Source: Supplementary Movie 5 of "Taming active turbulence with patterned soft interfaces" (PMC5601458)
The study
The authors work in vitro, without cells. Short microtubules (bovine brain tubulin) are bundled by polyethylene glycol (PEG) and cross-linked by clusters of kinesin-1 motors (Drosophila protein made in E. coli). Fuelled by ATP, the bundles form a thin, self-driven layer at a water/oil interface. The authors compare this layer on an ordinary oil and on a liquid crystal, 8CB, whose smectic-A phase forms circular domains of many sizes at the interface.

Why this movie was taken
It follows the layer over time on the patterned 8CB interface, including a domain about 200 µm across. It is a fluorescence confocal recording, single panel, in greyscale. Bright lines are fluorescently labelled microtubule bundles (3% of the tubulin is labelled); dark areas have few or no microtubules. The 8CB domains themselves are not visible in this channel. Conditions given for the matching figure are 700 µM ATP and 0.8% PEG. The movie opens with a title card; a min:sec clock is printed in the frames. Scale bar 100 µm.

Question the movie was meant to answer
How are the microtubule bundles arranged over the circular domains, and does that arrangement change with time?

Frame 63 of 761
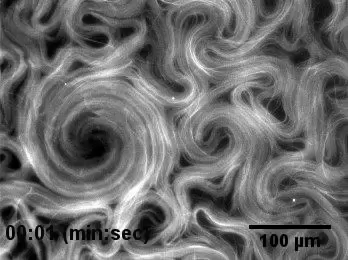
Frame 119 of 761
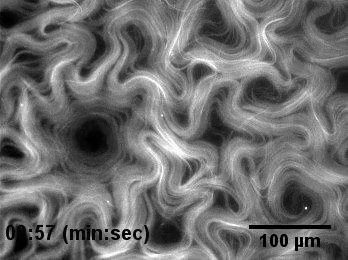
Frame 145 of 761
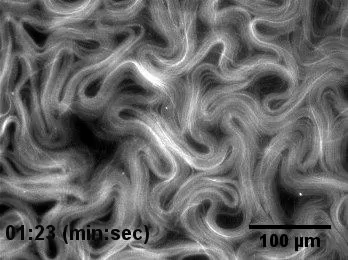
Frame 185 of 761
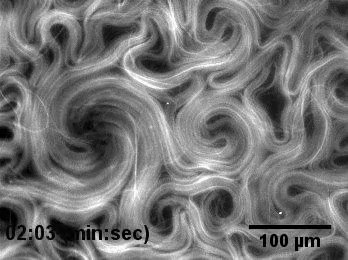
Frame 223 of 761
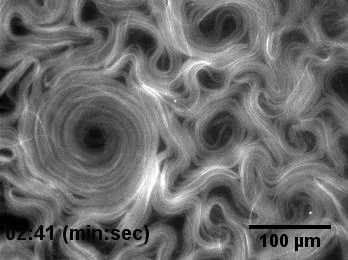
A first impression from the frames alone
The large swirl regains the same counterclockwise rotation after every loss of circular order. All five rebuilds turn counterclockwise, although circular order disappears each time. Concentric smectic layers would favour circling but should not select its sense. Leftover folds keep creeping counterclockwise during collapses, so residual flow is the likeliest carrier of memory. A chiral bias of the layer, or steady torque from neighbours, could also do it; a clockwise swirl elsewhere argues against a strong global bias. If direction were random each time, five matches to the initial sense would have about a 3% chance, which is suggestive for one swirl only.

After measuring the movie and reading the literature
Swirl never stops turning, so keeps its direction
One large swirl of motor-driven microtubules breaks up and rebuilds five times in one movie and turns the same way in all five because its rotation slows but never stops, a preserved direction that the source paper already reports.

What is missing comes first: nothing here tests cause. That would need motors stopped and restarted, or an isolated domain. The evidence through full collapses is one swirl in one movie.

In that swirl the observation holds in 5 of 5 collapses. But "regains" is the wrong word, because rotation never stops. Optical flow shows the counterclockwise speed slowing to 0.50-0.85 µm/s and recovering to 1.6-2.5 µm/s, with no clockwise image outside the tiny core. Polar cross-correlation agrees, with no negative step at three time lags. Circular order does break down: in the middle ring it falls from about 0.9 to near zero each time, outside first and core last. Rotation is slowest as buckling starts and already fast when the pattern looks most disordered.

The folded bundles lean the same way in every cycle, most clearly in the outer ring. The simplest account is that leftover flow shears new folds into a same-handed spiral, which then drives the rotation. This is inferred. Outer tilt comes 20 s before rotation, but inner tilt comes 16 s after it, and tilt in the inner and middle rings briefly crosses zero. Lags in a periodic signal cannot settle the order of cause.

Controls exclude a shared chiral bias: both senses sit side by side here and in Movie 2 (4 against 3 steady domains). In plain oil, 0 of 184 circular windows kept one sign, with median runs of 20-24 s. The reader's 3% coin-toss figure does not apply, since a swirl that never stops gives no independent draws. Neighbour torque remains possible.

The rule is not universal. Of eight swirls measured in this movie, five never changed sign; B reversed at about 52 s as it broke up, C crossed zero at the end, and G, near the printed overlay, was unclear. In Movie 2, 7 of 9 domains kept one sign and the two smallest reversed. Movie 4's one swirl was steady; Movies 3 and 6 were judged only by eye from drawn tracks.

The source paper states the main finding outright for this movie: handedness is randomly selected at assembly and preserved through the instabilities (Fig. 5). A later paper says confined nematics modulate circulation without reversing it. What may remain is the signed curve, the tilt sign and the small-swirl reversals, which I did not see in the parts read. These are refinements, so the finding should be scored as already in the source paper.

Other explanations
1. Global chirality of the layer (<5%). For: none. Against: A, C, F turn CW while the main swirl, D, E turn CCW; the 7 steady domains of Movie 2 split 4 CCW to 3 CW.
2. Random re-selection with five lucky matches (<2% for this swirl). For: B did change sign once while breaking up. Against: main rotation never reaches zero, so the five collapses are not independent draws and the reader's 3% does not apply.
3. Steady torque from neighbours (about 20% as main cause). For: A, beside the main swirl, turns the opposite way; B's speed correlates 0.56 with the main swirl. Against: D is also near and turns the same way; B reversed while the main swirl did not; other correlations are -0.26 to 0.31. Not tested: needs an isolated domain.
4. Tracking artefact or drift (<2%). Against: two methods agree, drift is negligible and a reversal is detected in B.

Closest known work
Nearest, opened: PMC5601458 (source): same swirl, same claim. Left over: a signed rotation curve, spiral-tilt sign, and small-swirl reversals, not seen in the parts I read.
PMC11929451 (confined bacterial vortices, opened in passages): says of earlier confined-nematic work that circulation is modulated but "keeps the same rotation direction (no reversals)". Same principle; differs in using wells and theory, not a smectic interface with full break-up.
PMC6104062 (Active nematics review, opened in passages): describes swirls on smectic domains; nothing on preserved direction in the passages returned.
PMC8452819 (simulated microtubules in an optical trap, abstract only): spontaneous circulation.
PMC6421422 (confined active nematics 2019, known only from a reference list, not opened): may already cover handedness in wells.

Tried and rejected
Automatic tracking of the tracer in Movie 6 was too noisy (60% CW steps); only visible tracks are used: CW. Movie 3 left panel likewise CCW. Flow near the clock and scale bar is corrupted, so swirl G carries little weight. Gear-like alternation of neighbours was not claimed: D breaks it and no statistics were done. "Rotation is weakest when order is lowest" was rejected by a check. Tilt leading rotation as proof of drive was dropped because the inner ring shows the reverse order.

